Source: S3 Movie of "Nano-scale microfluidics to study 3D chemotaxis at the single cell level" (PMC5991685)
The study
The authors build a microfluidic chip whose small chambers can be filled with a collagen gel containing cells and then given a diffusion-based chemokine gradient. They use it to film dendritic cells in the gel and compare them with cells on a fibronectin-coated surface and in mouse ear tissue.

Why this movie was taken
It is part of the description of cell morphology in the 3D gel. Mature (LPS-treated) dendritic cells grown from C57BL/6 mouse bone marrow are labelled with CellTracker Deep Red and embedded in a 1.7 mg/mL collagen I gel, which is also stained. A gradient of the chemokine CCL19 (maximum 5 µg/mL) is applied; its direction in the frame is not stated. The colours are not defined in the caption; red is presumably the cells and green the collagen. Single panel, after an opening title card. A clock in minutes is printed, reading 30 min in the last frame; the frame interval is not stated. The caption gives a 50 µm scale bar, but none is evident in the frames checked.

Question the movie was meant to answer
What shapes do dendritic cells have in a collagen gel under a CCL19 gradient, and do their shape and position change over time?

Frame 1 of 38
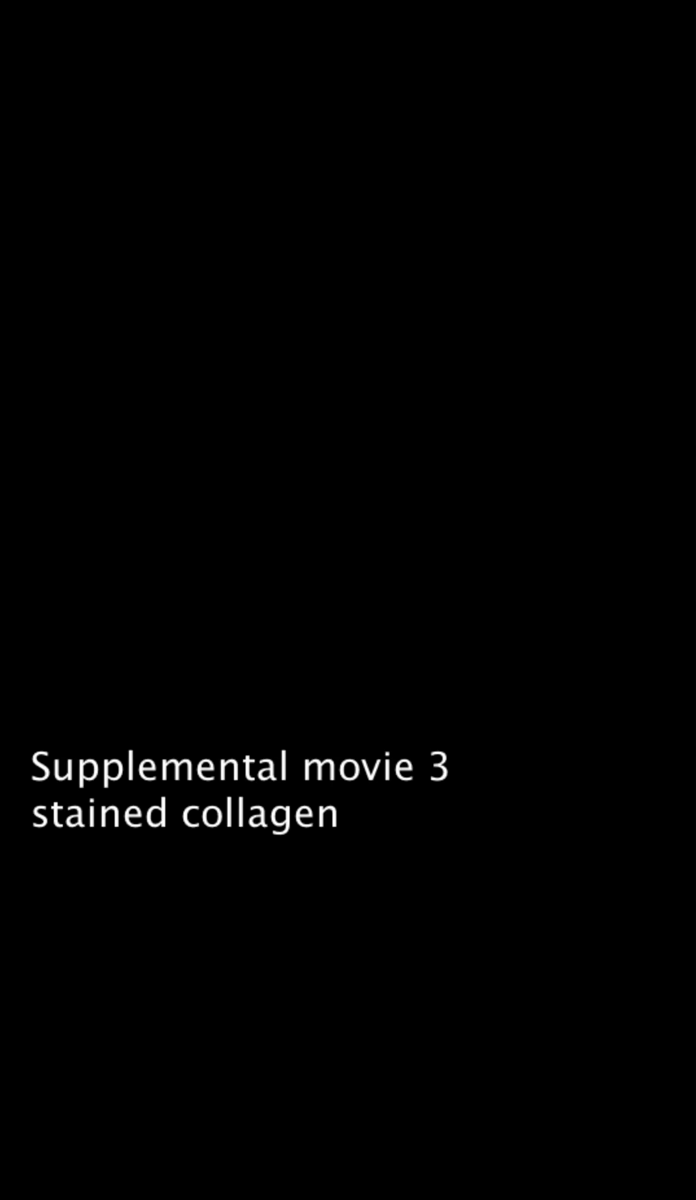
The system is a population of mature mouse dendritic cells suspended in a mesh of collagen I fibres, a simplified stand-in for the connective tissue these cells cross in skin. LPS exposure mimics bacterial danger. In dendritic cells generally, this maturation raises the receptor CCR7, which detects CCL19 and CCL21 and guides the cells toward lymphatic vessels and lymph nodes. A cell that senses more CCL19 on one side is expected to bias actin polymerisation toward that side, while myosin II contracts the rear and helps squeeze the nucleus, the bulkiest and stiffest organelle, through the pores. Work in other 3D gels shows that dendritic cells can do this largely without integrin adhesion, by pushing and flowing through gaps rather than digesting the fibres.

Here CellTracker Deep Red fills the cell bodies and the collagen is stained too, so cell shape can be read against the matrix that confines it. The experiment asks which shapes the cells adopt under a CCL19 gradient, and whether shape and position change over about 30 minutes. With the gradient direction unstated, movement alone will not prove chemotaxis.

The opening frame is only a title card announcing stained collagen, so the state of the cells and gel is not yet known.

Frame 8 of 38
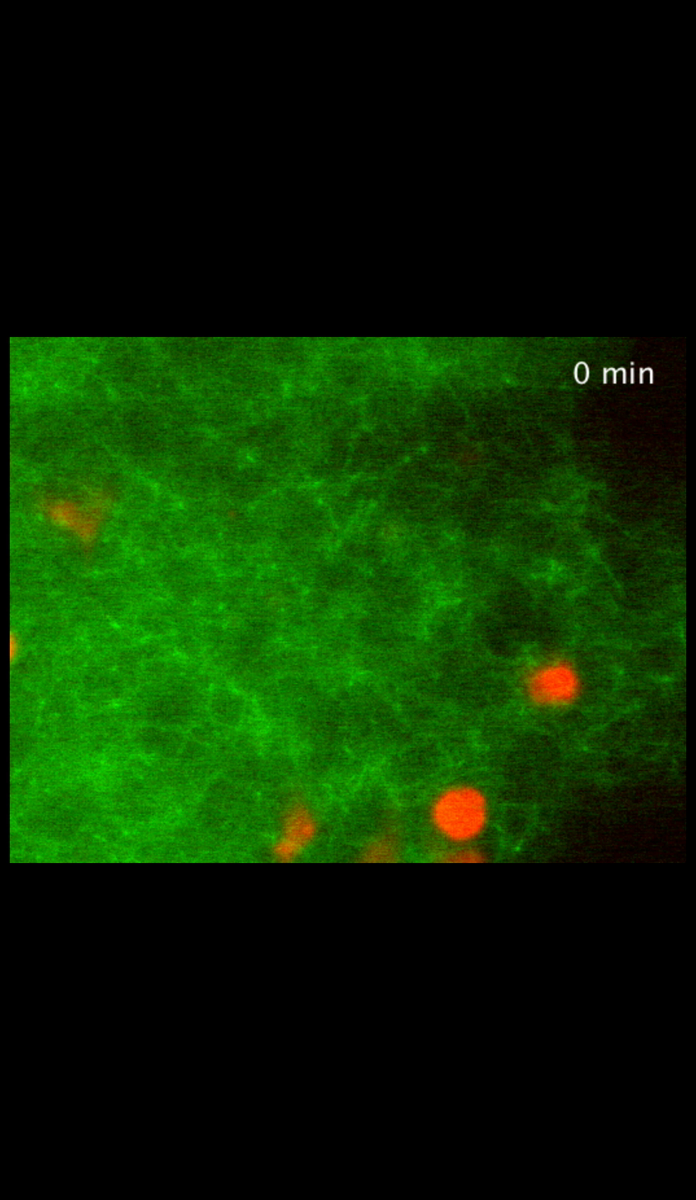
At the start of the clock, the dendritic cells are in different states of polarity within the same gel. One bright cell is almost perfectly round and its neighbour is compact and slightly angular. With no visible front or rear, actin protrusion is probably weak or not yet concentrated on one side, although a round outline could also be an unhealthy cell or an elongated one seen end-on. A dimmer cell across the field tapers into two or three points, and another, closer to the rounded pair, is elongated and lobed. These shapes fit cells pushing processes into gaps between fibres, but both are blurred, so probably partly out of the focal plane.

The collagen forms an uneven mesh of fine fibres, denser patches and darker gaps. One gap beside the angular cell is at least cell-sized and could be a pore or an unlabelled cell. This is the baseline; no movement can be judged yet.

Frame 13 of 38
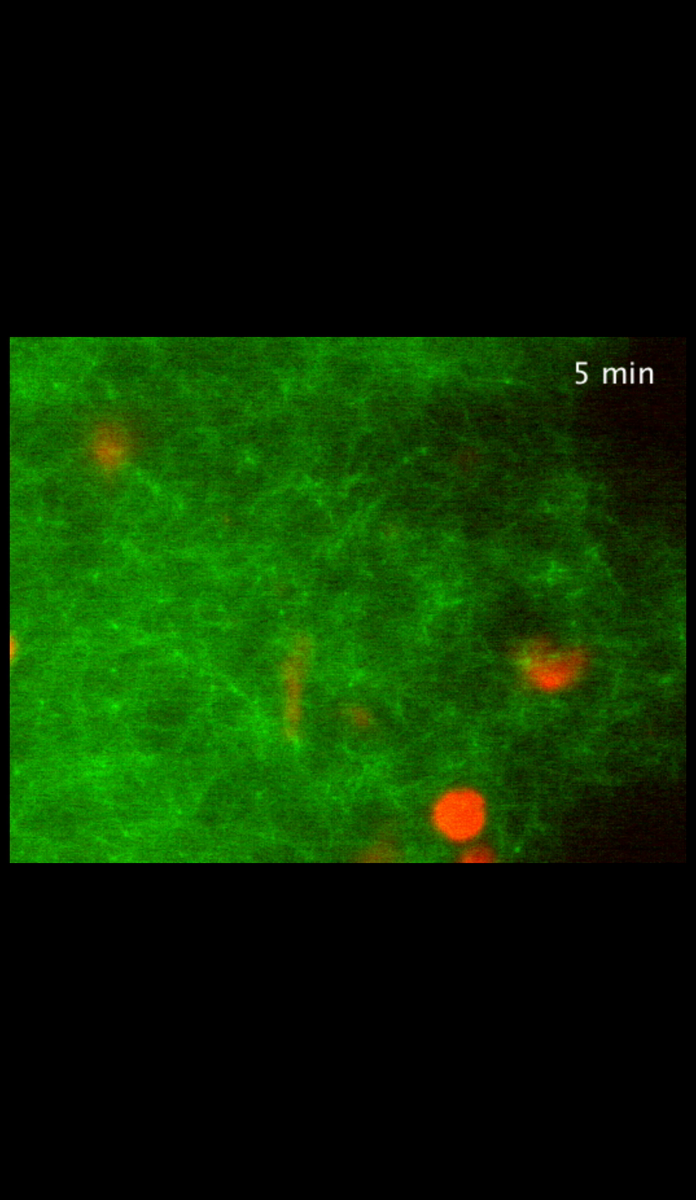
Two dendritic cells are now migrating through the gel, while a third begins to polarise. The lobed cell advances about two and a half diameters of the round cell in five minutes, roughly half a diameter per minute. At 3 min its front splits into a slim leading prong and a side arm, both ahead of a bulky rear. The body then stretches into a thin rod along the leading prong, probably as actin pushes the front through a gap and myosin II contraction brings the rear after it. By 5 min the end of the side arm lies about a diameter away with no visible link in this plane, so it is either a competing branch partly out of focus or another cell. The tapered cell loses its points and travels a shorter distance, 1.3 diameters, in roughly the same direction.

The angular cell hardly moves, but its compact outline spreads into two lobes, one at the rim of the neighbouring dark gap and one angled away from it, with collagen signal between them. It may be probing separate openings around a fibre.

The bright round cell and most fibres stay put, so drift cannot explain the movement, and the matrix is not grossly rearranged. The shared direction fits CCL19 guidance but cannot prove it.

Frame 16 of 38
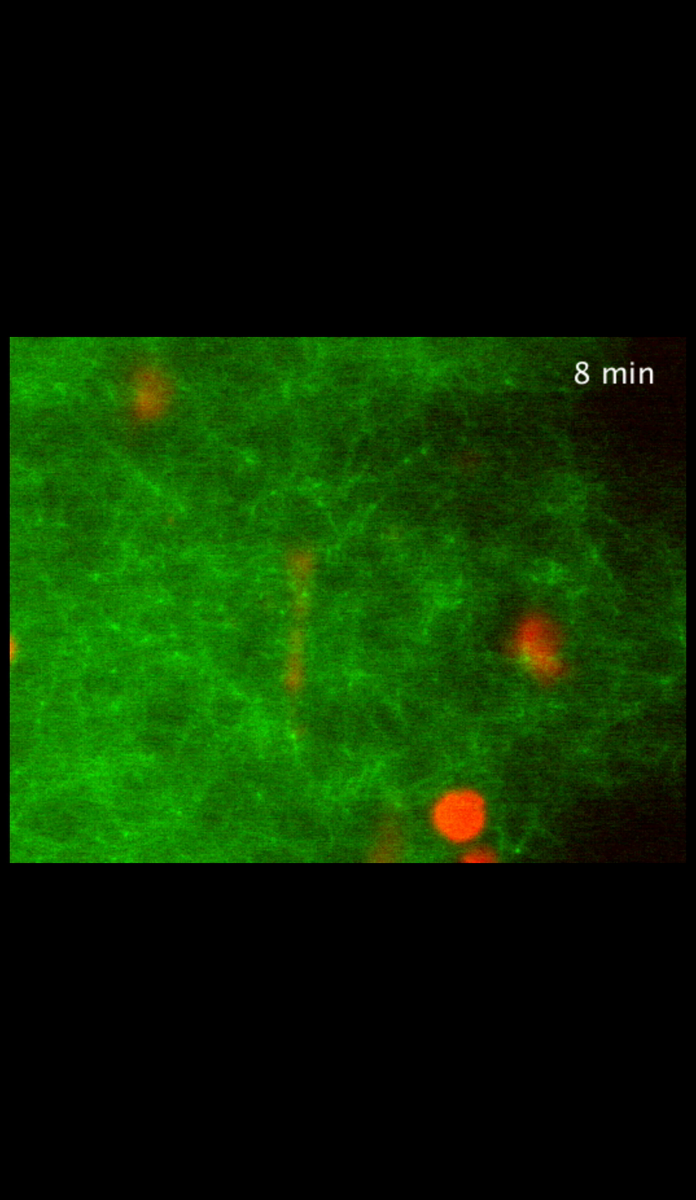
The angular dendritic cell now resolves its two-lobed state into one direction, which looks like one protrusion winning over another. At 5 min it straddles a patch of collagen; by 7 min the lobe in the dark gap enlarges, and at 8 min that lobe holds most of the cell while the other shrinks. Probably actin growth and cytoplasmic flow favour the roomier side while myosin II contraction withdraws the losing lobe.

The rod-shaped cell stretches to about two and a half to three round-cell diameters, its front advancing about one and a half diameters in three minutes. The side patch draws in to its rear, meets it at 6 min, is a small knob there at 7 min and a faint remnant at 8 min. With its start as a side arm of the front, this favours a retracting branch that the body has passed over a separate cell, though a follower is not excluded. The swollen ends and thin middle suggest cytoplasm squeezing through a narrow track.

The formerly tapered cell moves over a diameter. All three head broadly the same way, strengthening the hint of guidance, while the bright round cell stays inert.

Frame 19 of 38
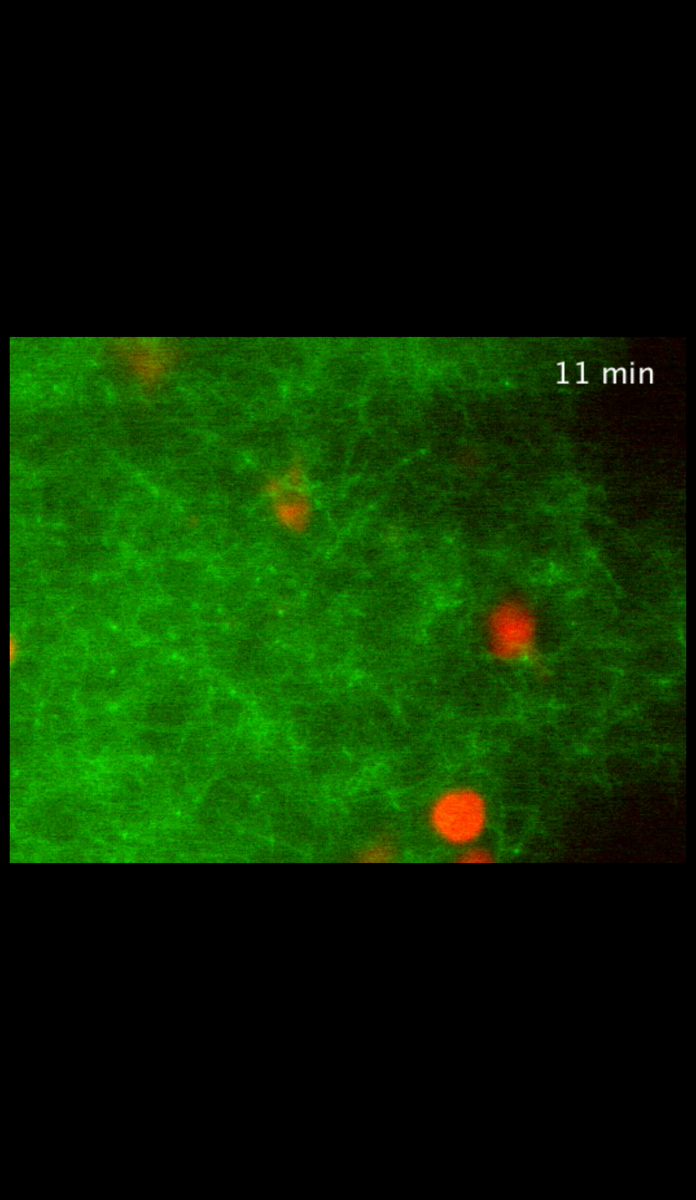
The rod-shaped dendritic cell is now bringing its rear forward, completing the retraction half of a migration step. Between 8 and 9 min its front lobe stays almost in place while the tail shortens sharply, and a faint thin arm appears ahead of the lobe to one side; at 10 min the cell body fills that side. By 11 min the rear has advanced nearly three round-cell diameters and the front about half as far, so the cell becomes compact again. Myosin II contraction probably drives the rear and squeezes cytoplasm forward. The front then forks around collagen signal, as if exploring two openings.

The former two-lobed cell now has nearly all of its body in the gap, which stays dark in the collagen channel with the cell inside. Its losing lobe thins to a tail past a bright collagen spot that shifts only a few hundredths of a cell diameter toward the advancing body, so the tail may be caught there and tugging lightly. The cell's entry favours a pore over an unlabelled cell.

The tapered cell continues slowly to the field edge, and the bright round cell stays inert. A dim cell beside it withdraws its visible end the other way, or leaves focus, so a shared direction across all cells remains uncertain.

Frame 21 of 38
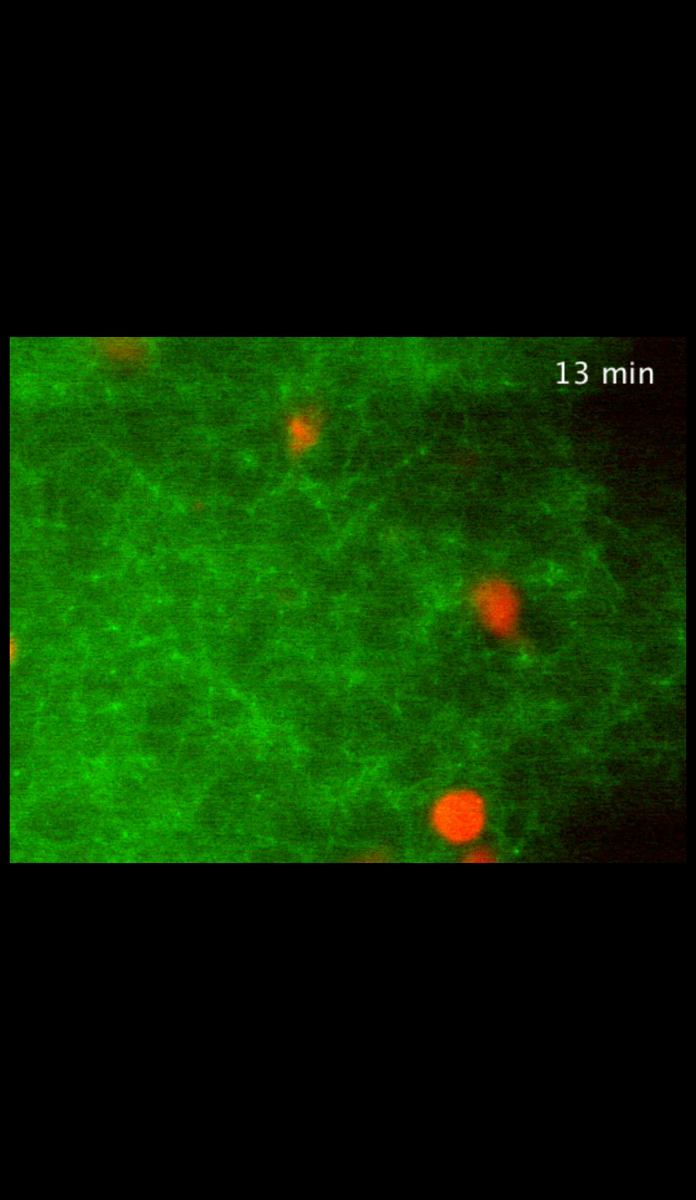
The rod-shaped dendritic cell has resolved its fork: one branch becomes the new front and the whole cell follows it. By 12 min most of the cell has entered the leading prong, with the losing prong left as a stub beside the rear. By 13 min the stub is gone and the compact body lies about 1.2 round-cell diameters ahead. Actin growth probably persists in the winning branch while myosin II contraction empties the other.

The fork had formed at a junction of collagen fibres that was visible before the cell arrived and is still there, almost unmoved, after it leaves, so the cell probably slipped around this obstacle without clearing a path.

The former two-lobed cell advances about half a diameter, leaving part of the dark gap empty, which further supports a pore. Its tail withdraws toward the bright collagen spot. Relative to the surrounding gel, the spot and the rim beside it have followed the cell by about 7% of a round-cell diameter since 0 min, which suggests a weak pull through the tail, though the cell's overlap makes the early position less certain.

The tapered cell crosses the field edge, its visible part now sliding back sideways, so its heading may have changed. The round cell remains inert.

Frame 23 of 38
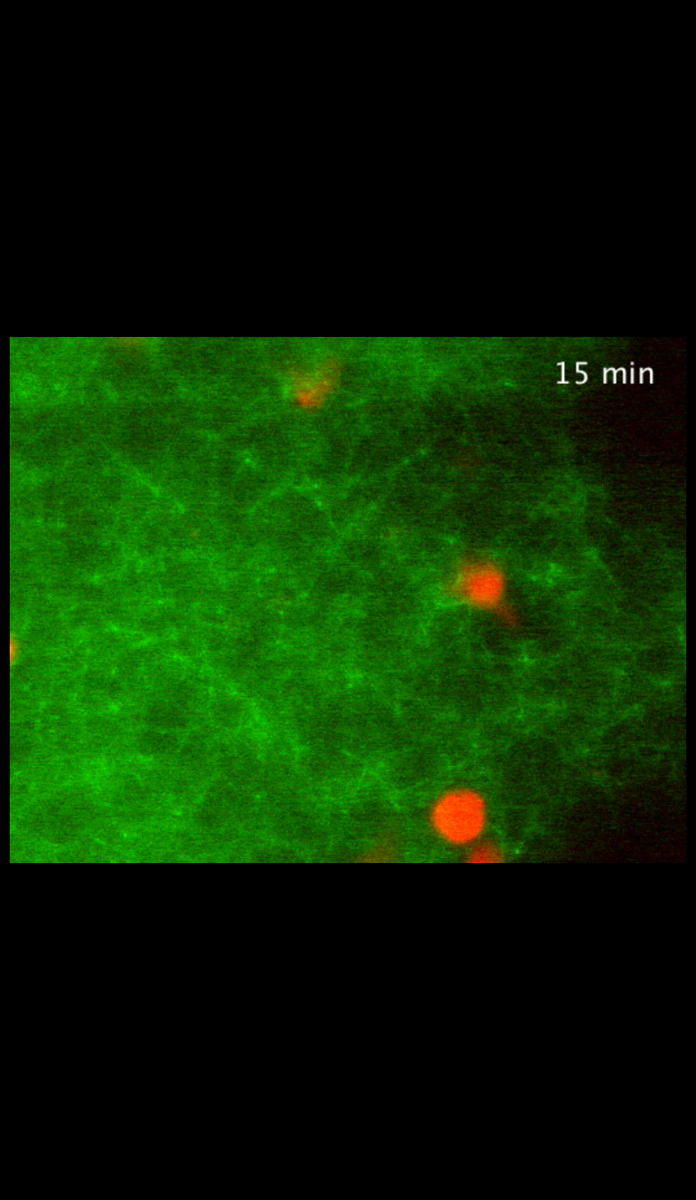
The former two-lobed dendritic cell has let go of its anchorage and now has a clear front and rear. At 13 min its tail still reached toward the bright collagen spot; at 14 min the tail is clear of it, and by 15 min the body has advanced nearly half a round-cell diameter with the thin tail trailing in the dark gap. As the tail clears, the spot springs back by about a hundredth of a round-cell diameter, a small shift near the limit of detection but in the direction expected if a weak elastic pull has been released. The body moves fastest here, about 0.3 diameters per minute. The tail resembles a uropod, probably kept contracted by myosin II. The front becomes broad and faint against denser collagen at the gap's far side, as if thin protrusions are testing the next openings.

The former rod-shaped cell advances about 0.8 of a diameter, then forks again: a brighter rear joins two dim arms around collagen signal. Repeated branching suggests it samples routes at successive obstacles, though its dimming may mean it is leaving the focal plane. The fibre junction behind it persists.

The tapered cell has almost left the field, and the round cell remains inert.

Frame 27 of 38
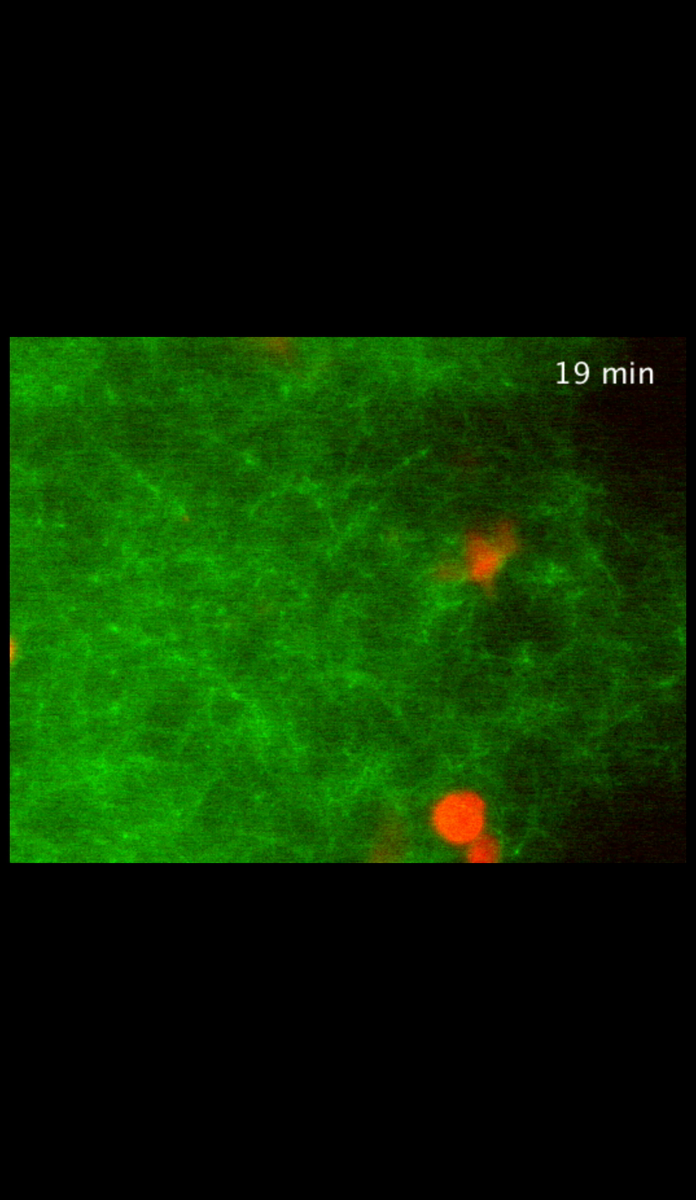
The former two-lobed dendritic cell has reached denser collagen at the far side of the gap and now probes several routes at once. Its uropod-like tail shortens to a stub by 16 to 17 min, probably through myosin II contraction, leaving the gap empty and its bordering fibres in place. A broad dim lobe and a second corner then grow, and by 19 min three arms surround collagen signal: one sideways, one forward and one angled away. The body has moved only about half a round-cell diameter, so actin probably drives competing protrusions before the bulk commits. In other dendritic cells in gels of this density, the nucleus usually travels ahead of the microtubule-organising centre and can gauge which pore is widest (PMC12307229); it is unlabelled here. The arms' spread does not argue against CCL19 steering, because dendritic cells among pillars also send out side protrusions while their organising centre travels straight up a chemokine gradient (PMC7265309).

The former rod-shaped cell keeps both arms until 16 min, then commits to one by 17 min and slips mostly out of the field, again without visibly clearing fibres. The tapered cell is gone and the round cell stays inert. Its dim neighbour becomes more visible again, so its earlier withdrawal was not lasting, and a second, brighter neighbour pushes in from the field edge against the round cell.

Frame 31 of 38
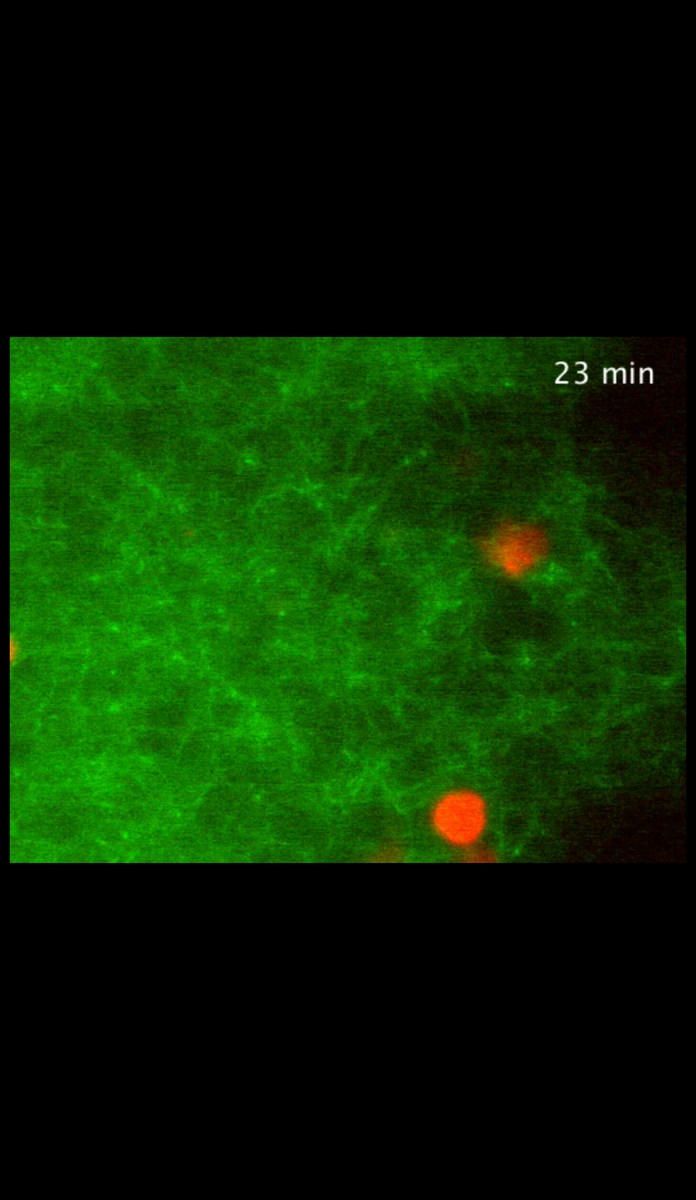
The former two-lobed dendritic cell has settled its competition between protrusions by abandoning the sideways arm and turning along the far rim of the gap. That arm persists at 20 min and has nearly gone by 21 min, while the opposite lobe remains. At 22 min a new corner appears on that side, giving a brief three-lobed shape; by 23 min the cell is compact and its body lies about half a round-cell diameter further that way, most of the shift coming in the last minute. Actin growth probably gained the upper hand there while myosin II contraction recovered the other lobes. The blunt, hazy outline suggests it is still probing, perhaps out of the focal plane.

This turn runs across its earlier path, so local openings may be steering it as much as CCL19. The gap and its surrounding fibres persist, again without visible clearing.

The former rod-shaped cell has left the field, last seen as a thin trailing strand at 20 min. Both cells beside the inert round cell show less of themselves at the edge, through retraction or focus loss, so they add no evidence of a common heading.

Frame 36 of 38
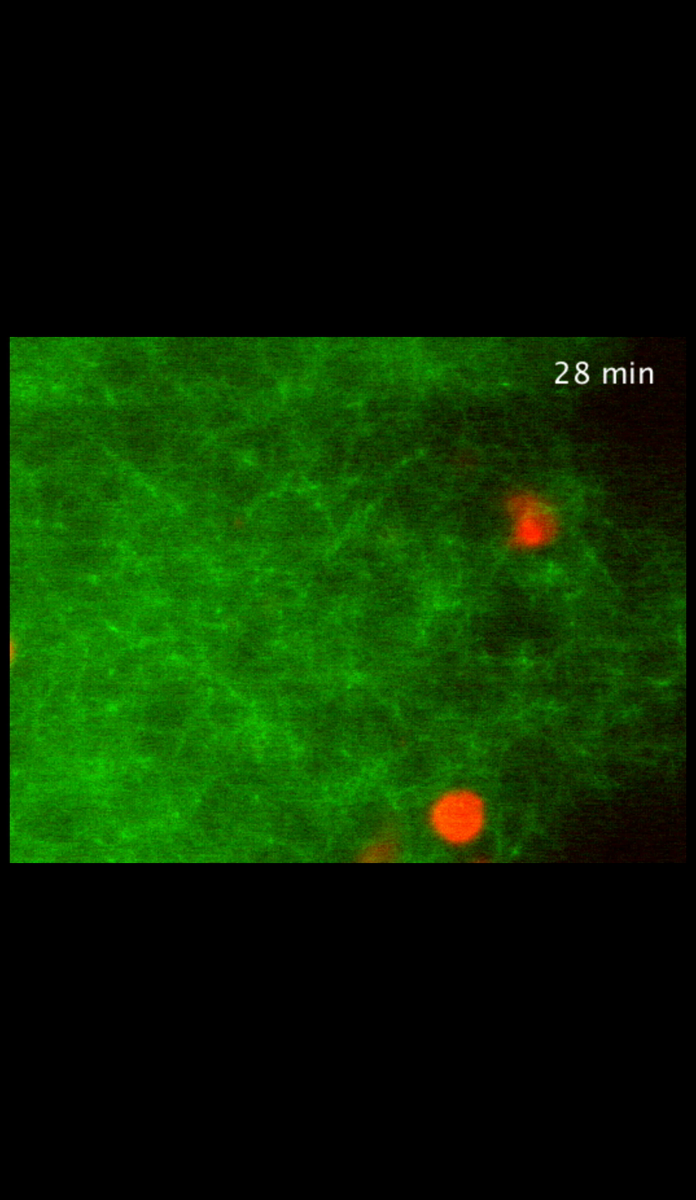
The former two-lobed dendritic cell is still choosing a route slowly, replacing one protrusion with another as its body edges away from the gap. From 23 to 26 min it lengthens obliquely, keeping a dim arm on one flank that reaches furthest from the body at 26 min. That arm shortens at 27 min and is gone by 28 min, while a lobe grows on the side facing away from the gap. Actin growth has probably shifted to this lobe as myosin II contraction empties the old arm.

By 28 min a compact bright body sits behind a notch, with the dimmer lobe ahead, as if the bulk of the cell has yet to follow; the brightening could also mean the body has returned to focus. Its net advance is only about half a round-cell diameter in five minutes, against two and a half for the former rod-shaped cell early on. The collagen signal around it is only about half that along the rod-shaped cell's path, although the signal falls toward this side of the field generally. A denser matrix is therefore not evident as the brake, and repeated changes of protrusion, local pore shape or cell state could explain the slow pace. The collagen patch behind it and the empty gap persist.

The round cell stays inert. Its brighter neighbour has almost disappeared by 26 to 28 min, while the dim one extends again to 26 min, having advanced and withdrawn several times without leaving its place.

